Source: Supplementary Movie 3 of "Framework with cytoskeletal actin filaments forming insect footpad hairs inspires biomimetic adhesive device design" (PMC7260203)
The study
The authors examine how the adhesive footpads at the tip of the Drosophila melanogaster leg (the pretarsus) form during the pupal stage, and test the role of cytoskeletal actin using RNAi against Actin5C (Act5C).

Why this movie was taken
It follows a developing footpad in a living Act5C knockdown pupa, svp>mCD8::GFP, Act5C RNAi, elav-Gal80. svp-GAL4 drives both the RNAi and the membrane marker mCD8::GFP (green) in footpad-forming cells; it also labels some cells associated with the ventral side of the claws. elav-Gal80 blocks GAL4 activity in neurons, to avoid lethal effects of the knockdown. There is no nuclear marker. Single panel, confocal time-lapse, lateral view, distal to the right. Stated period 24 h to 42 h after puparium formation (APF), one image every 20 min; many video frames are repeats. No clock or scale bar is visible in the frames checked. No control pupa is shown in this file.

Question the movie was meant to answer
How do the shape and position of the labelled cells change over this period when Act5C is knocked down?

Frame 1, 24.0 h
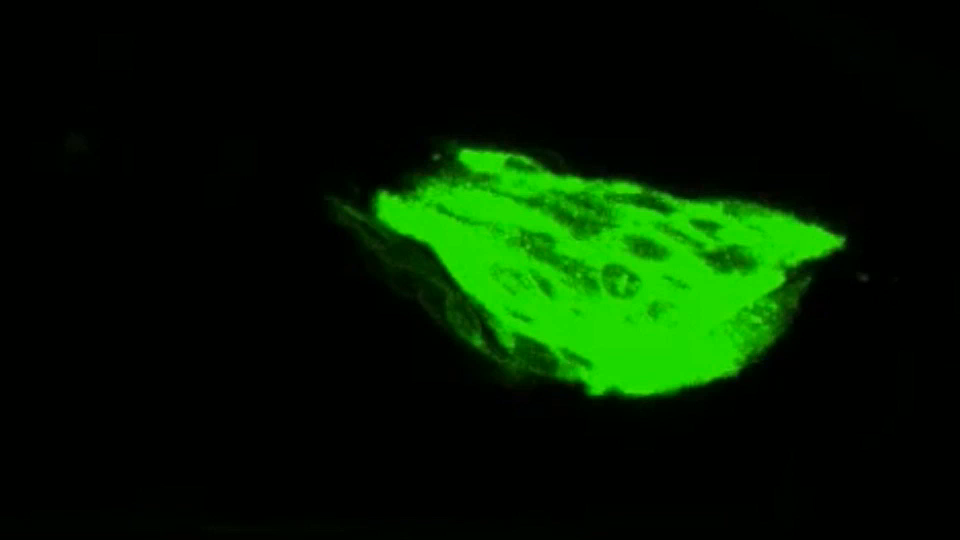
The footpad at the tip of this fly leg is being built by a compact group of pupal epithelial cells that have not yet sent out hair-like projections: the mass has a mostly smooth ventral edge and tapers to a point distally. From other work, an insect adhesive hair generally forms when an epithelial cell extends a process stiffened by actin bundles, and cuticle secreted over its surface preserves that shape after the cell withdraws. Act5C encodes one of the fly's two cytoplasmic actins, so knocking it down tests whether these cells need a full actin supply to elongate and hold their positions. Act42A and leftover Act5C may make the loss partial.

svp-GAL4 is strongly active now, since mCD8::GFP fills most of the group; the marker shows membranes, not actin or knockdown strength. The oval gaps in the signal are probably nuclei, perhaps some vacuoles, with many elongated along the proximal-distal axis, suggesting cells stretched that way. Ventrally, saturated signal hides cell borders. Fainter cells outlined along the proximal-ventral margin probably express the driver weakly or lie out of focus. Some labelled cells may belong to the claw. Without a control, nothing here can yet be called a knockdown effect.

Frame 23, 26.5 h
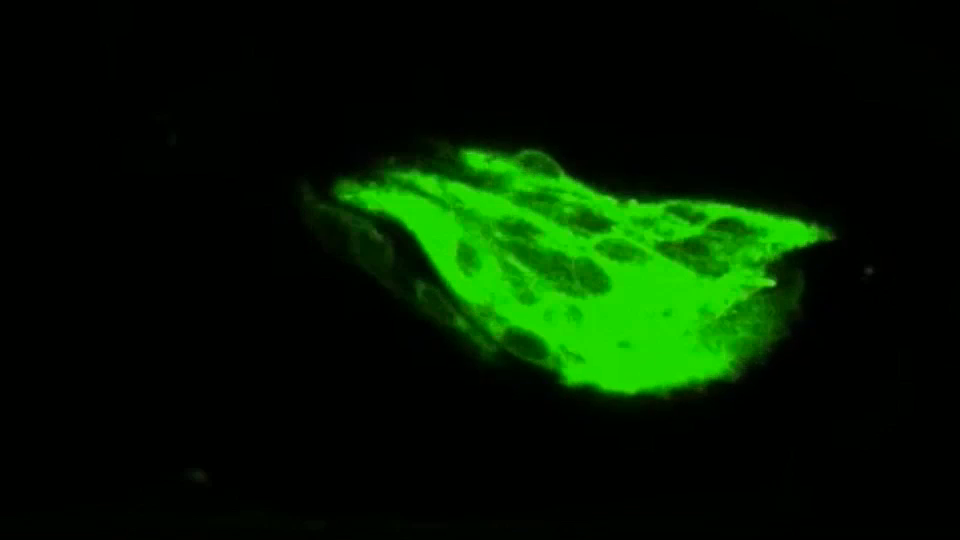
The footpad cells are still reshaping as a connected sheet and have not begun making hairs: the ventral margin stays smooth, with no row of processes. The labelled group's proximal end draws out into a narrower extension, mostly after about 25.7 h, while its ventral edge holds position, so drift alone does not explain the change. From about 25.2 h the dorsal margin also sags into a shallow saddle beside a cell that bulges outward. Cells are probably elongating or sliding past one another, though pulling by neighbouring unlabelled tissue or a tilt of the leg could give the same outline.

The oval gaps become larger and smoother-edged, which fits nuclei in rounder cells, but different cells may simply be entering the focal plane. Proximal-ventrally, a dark space widens between the strong expressers and the faint cells, suggesting the two populations are separating or that unlabelled tissue lies between them. Without a control, none of this can be assigned to Act5C loss.

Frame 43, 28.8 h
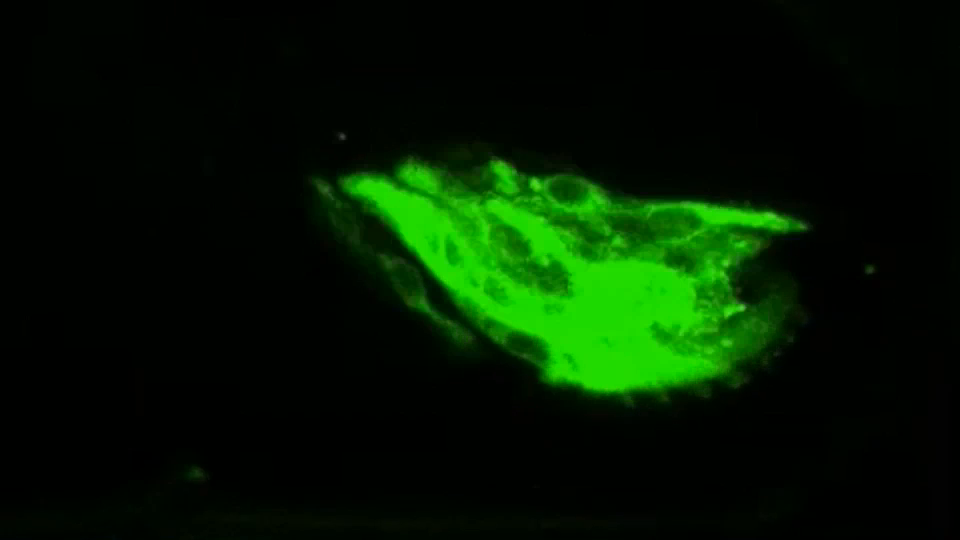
The footpad cells are now sending out their first small processes. A row of short, fairly evenly spaced projections emerges along the ventral-distal margin, barely hinted at early in the interval, recognisable by about 27.6 h and clearest at 28.4-28.8 h. They are probably nascent adhesive hairs, so Act5C RNAi has not blocked their initiation here; residual Act5C or Act42A may supply the actin. The study's control pupa shows its first stubs at about 28-29 h, so initiation is not obviously delayed either. mCD8::GFP shows only membrane, so actin bundles cannot be judged.

Behind the stubs, the oval gaps, probably nuclei, become scarcer in the centre of the sheet. Most of this loss comes in one step at about 27.9 h, when the whole picture, empty background included, brightens by about a third; saturation or a new focal plane therefore explains it better than nuclei moving away. Distally, the dorsal point thins and retreats by about a twentieth of the group's length while the notch beneath it deepens, perhaps as claw-associated and footpad cells part. Bright dorsal puncta could be vesicles or cell fragments.

The dorsal bulging cell noted earlier comes and goes, so that bulge and saddle probably reflect focus rather than steady reshaping.

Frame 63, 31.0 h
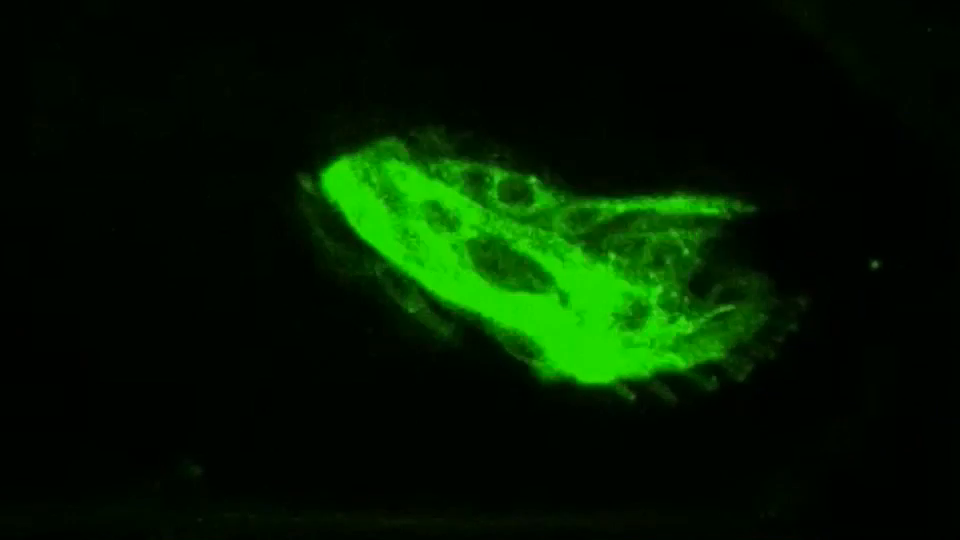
The footpad cells are drawing out the hair-like processes they had just begun, mainly by pulling back the surface between them. The stubs become slender, distally slanted shafts, clearest from 30.7 h, yet their tips do not advance; instead the margin at their bases recedes proximally and dorsally, by about 4% of the group's length. The tips are probably anchored. From other work, by 30 h the apical matrix protein Narrow covers the footpad hair cells and fibres link the tarsal tip to the pupal case [PMC10119690], although matrix is unlabelled here. Hairs of the study's control pupa also lengthen at this age with nearly still tips, so Act5C RNAi has not blocked this step.

The cell mass behind the hairs moves about twice as far. Its dorsal point retreats throughout, and from about 29.8 h its proximal end advances and turns blunt. The whole picture brightens at 29.8 h, so the exact onset is uncertain. Cell bodies are probably withdrawing from an anchored apical surface; pulling or tilt of the whole leg could contribute.

Inside, smaller gaps give way to one large, smooth oval by 30.7 h. It looks too big for a typical nucleus here, so it may be a vacuole, an intercellular space or an unlabelled cell. The dark space beside the faint cells narrows, weakening the idea of steady separation.

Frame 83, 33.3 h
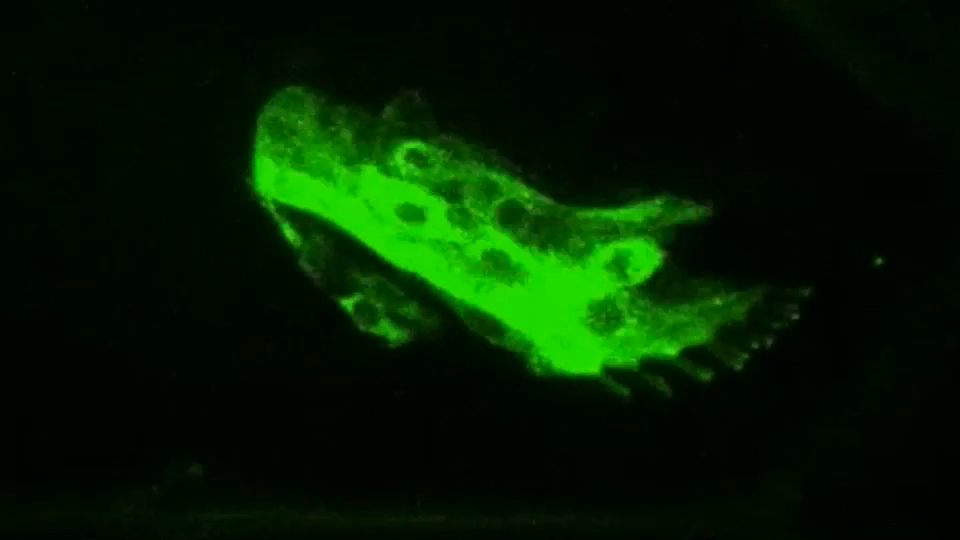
The footpad cells keep moving their bodies proximally while their hair tips stay anchored. The proximal end advances throughout, by about a tenth of the group's length, and from about 31.7 h swells into a dorsal lobe. The hair bases recede too, by about 4% of that length, so the shafts lengthen visibly with almost still tips. In the study's control pupa the same lobe forms at this age and is packed with nuclei, while nuclei leave the distal region. The lobe here therefore probably collects hair-cell bodies, and its formation is not a knockdown effect. Retreat of the dorsal point also fits pulling on the whole pretarsus.

The large oval narrows step by step to a nucleus-sized gap by 33.3 h, so a closing space between cells or a shrinking vacuole is plausible, as is a changing focal plane. A rounded cell becomes distinct in the distal notch from about 32.6 h; the control has a similar bright cell there, so it is probably a normal, perhaps claw-associated, cell.

The hairs look crisper and the faint ventral cells brighter, but the whole picture brightens by about a third at 32.4 h, so neither shows stronger expression. The dark space beside the faint cells reopens, leaving a thin membrane strand to the proximal end, which revives the separation I had doubted.

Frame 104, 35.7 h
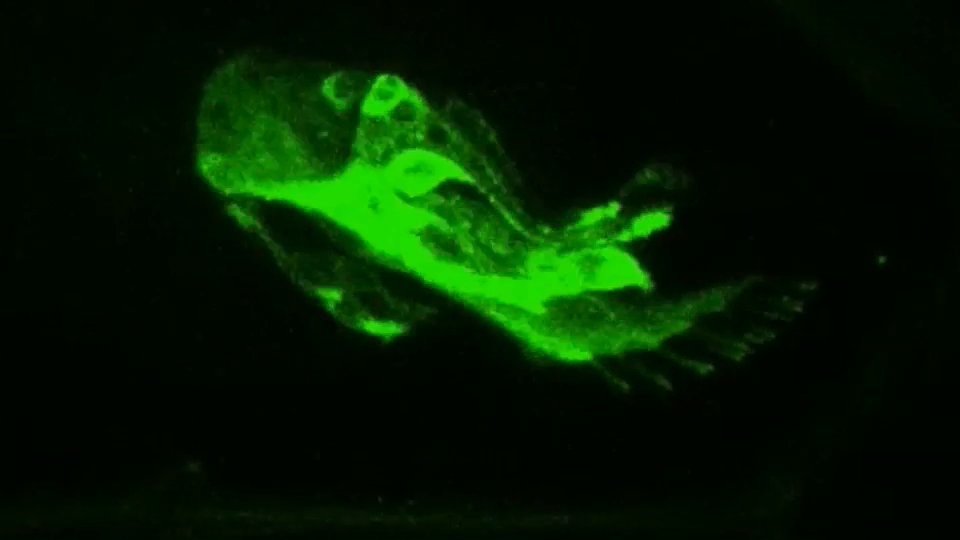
The hair-cell bodies appear to keep collecting in the proximal lobe, leaving the hairs on a thin apical layer. The nucleus-like gap behind the hairs disappears by about 34.4 h, leaving a dim lamella, as expected if nuclei have left it; in the study's control pupa few nuclei remain in the distal region by 36 h. Hair tips barely move while the bases recede by another 4% or so of the group's length, so the shafts again lengthen because the cell surface withdraws rather than because tips grow. The lobe's proximal edge advances by about a tenth of that length.

A second, strongly labelled set of cells now stands apart from the dim lobe. Dorsally, one cell first shows a bright rim around its probable nucleus, then a distal taper from 34.4 h, suggesting a body pulling away while still attached. By 35.3 h the strong signal lies in a ventral band and arched dorsal cells, with a faint region opening between them. These may not be hair cells at all. The control's sheet still looks continuous at this age, so early sorting could be an effect of Act5C loss, but one pupa each, saturation and tissue tilt leave this open.

The distal-notch cell becomes wedge-shaped, weakening my rounding-up suggestion.

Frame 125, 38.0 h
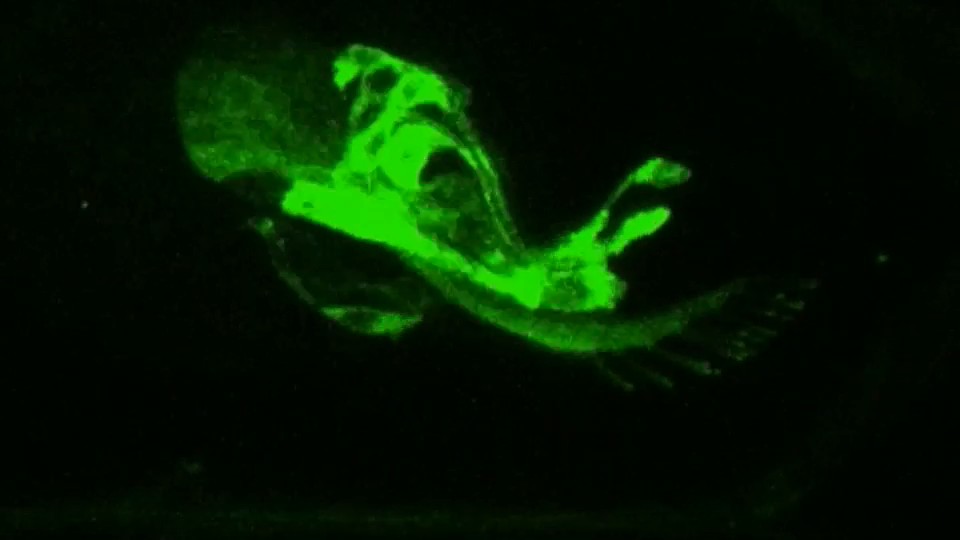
The footpad now separates into three parts: a thin hair-bearing layer, a dim proximal lobe that probably holds the hair-cell bodies, and strongly labelled cells between them. Strong mCD8::GFP signal leaves the ventral edge, so by 38.0 h a dim, smooth band supports the hairs while their tips stay in place. This band runs proximally beneath the strong cells until they hide it. In the study's control pupa such a layer is almost free of nuclei by 38 h and continues into the lobe, so it is probably the stretched apical part of the hair cells. Apical matrix probably holds it, perhaps with the first cuticle.

The strong band moves the other way: its proximal taper shortens distally, mostly by 36.9 h, leaving a blunt end and later a dark gap on the ventral side before the dim lobe. The control still has an unbroken sheet at 38 h and narrows at a comparable place by about 40-41 h, so parting is probably normal remodelling that happens earlier or more completely here. Lost attachment, retraction or a focus change could explain it.

Dorsally, cells brighten into a network, and a dark space opens beneath an arched cell from about 36.5 h, probably an intercellular space or unlabelled tissue. Distally, two processes, perhaps claw-associated, become clearer, one on a thin stalk, while the wedge-shaped cell shortens late.

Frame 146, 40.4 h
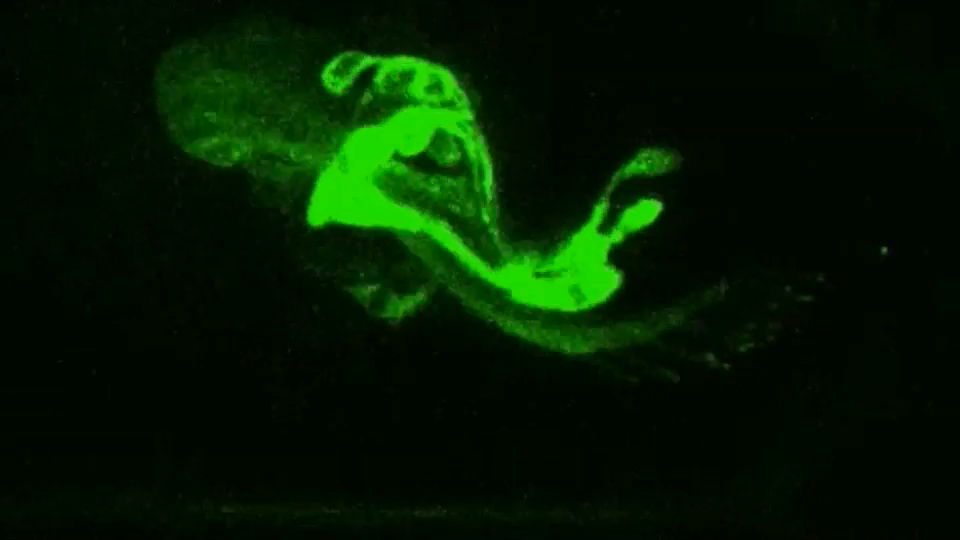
The strongly labelled cells are gathering into a continuous hooked mass, while the hair-bearing layer stays in place but loses membrane signal. The band's blunt proximal end keeps retracting distally and broadens into a wedge. It fuses in outline with the arched dorsal cells, mostly from 39.6 h, as gaps between them fill. Its middle meanwhile thins to a strand linking this mass to a compact distal cluster. The study's control pupa has a similar bright cluster beside its nucleus-filled lobe by about 40 h, and another near the claw, so these are probably cells other than the hair cells, whose bodies would lie in the dim lobe. Contraction, piling up or tissue rotation could each merge the outlines.

The hairs and their layer dim: the distal layer loses over a third of its signal between 38.0 and 40.1 h, the lobe less than a fifth. Bleaching alone therefore fits poorly, and saturated cells cannot test it. When the whole picture brightens at 40.4 h, the layer does not. The control's layer and hairs remain bright at these ages, so membrane loss may reflect reduced Act5C, though this is one pupa each. In the fly wing, the first cuticle layer is patchy from about 36 h and still has gaps at 42 h [PMC4883753], so these hairs may be only partly encased.

A dim rounded profile appears beneath the arched cell from about 38.8 h. The faint ventral cells' proximal strand fades by 40.1 h.

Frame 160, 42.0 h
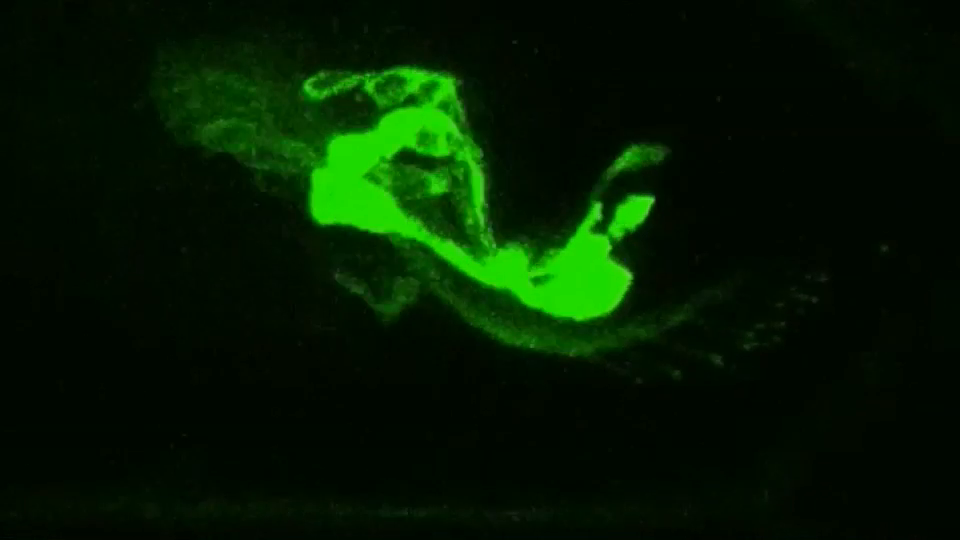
The strongly labelled cells are settling into two linked masses while the hairs lose a little more signal; the hair-cell bodies probably remain in the dim proximal lobe. The proximal mass stops retracting, and its pointed wedge turns into a blunt block, mainly between 41.7 and 42.0 h. The distal cluster rounds up and bulges slightly toward the hair-bearing layer. The strand between them persists without further thinning, so the cells may remain mechanically connected, although saturated signal hides their borders. The study's control pupa also keeps a bright proximal cluster and a claw-side cluster at 42 h, so two masses are not in themselves a knockdown effect.

The hair shafts and their supporting layer fade slightly further, leaving mostly tip puncta in nearly unchanged positions. The puncta may be membrane held at the tips, or the spatula-shaped ends that normal hairs already have by 40 h [PMC10119690]. The control's shafts and layer stay well labelled at this age, so this fading is a candidate effect of Act5C loss, though focus and bleaching may contribute. The shorter claw-associated process loses its visible link to the cluster by 42.0 h, perhaps because its neck thins or leaves focus.

This knockdown pupa therefore initiated and kept hairs and formed the lobe as the control does; what differs is the membrane left in the hairs and how early the strong cells parted from the lobe.

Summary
A footpad is built by epithelial cells that send out hair-like processes. From other work, actin bundles stiffen such processes and cuticle then preserves their shape. At 24.0 h the svp-GAL4 cells, marked by mCD8::GFP, formed a compact group with a mostly smooth ventral edge. By 27.6-28.8 h they had sent out a row of short processes, close to the 28-29 h of the study's control pupa. Initiation therefore proceeded under Act5C RNAi, perhaps using residual Act5C or Act42A.

From about 29 h the hair tips stayed nearly fixed while the bases receded, so the shafts lengthened mainly as the cell surface withdrew. The tips were probably held by apical matrix, which covers these cells by 30 h [PMC10119690]. From about 31.7 h a proximal lobe swelled; in the control the same lobe fills with nuclei as they leave the distal region, so it probably holds the hair-cell bodies. From about 34 h strongly labelled cells, probably a different set, stood apart from the dim lobe and hair layer. Their proximal end retracted distally from about 36 h, and by 42.0 h they formed two masses joined by a strand. The hair shafts and their layer lost most of their signal. The whole picture brightens in steps at 27.9, 29.8, 32.4 and 40.4 h, so brightness changes across those times are not biology; focus, tilt and bleaching may add to others.

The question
The labelled cells change from a compact, tapered group (24.0 h) to a hair-bearing sheet (28.8 h), then to a stretched group with a proximal lobe (33.3 h). They next separate into a thin hair layer, a dim lobe and strongly labelled cells between them (38.0 h), which finish as two linked masses (42.0 h). The dorsal-distal point retreats proximally, mostly before 36 h, while hair tips barely move. The lobe keeps advancing proximally until about 40 h, whereas the strong band shortens back distally.

The movie answers the descriptive question partly: outlines and positions are clear, but saturation and a changing focal plane hide individual cells. Set beside the study's control movie, hair initiation, base withdrawal and lobe formation look normal. The fading of the hairs and the early parting of the strong cells differ, but one pupa each and no measure of knockdown cannot prove that Act5C loss caused them.

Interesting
First, the strong band parts from the lobe at about 36-38 h, when the control's sheet is still unbroken; the control narrows there by about 40-41 h. Weaker cell contacts may let the cells part early, or the pupae may differ in stage. I have moderate confidence in the timing difference, low in its cause. Volumetric imaging of several control and knockdown legs, with junction markers and laser cuts, would test this.

Second, the hair layer and shafts fade between 37 and 42 h, leaving puncta at the tips, while the control's stay well labelled. Without enough actin, hairs may not hold their membrane and cytoplasm; the puncta may be the spatula-shaped ends. I have moderate confidence in the difference, low in the mechanism. Cytoplasmic and actin reporters, a cuticle stain and electron microscopy could distinguish withdrawal from bleaching.

Third, hairs lengthen from about 29 h with still tips and receding bases, in knockdown and control alike. The tips may be tethered by matrix while cell bodies pull away. I have high confidence in the geometry, moderate in tethering. Removing matrix proteins such as Narrow, or cutting the fibres to the pupal case, would show whether the tips then retreat.

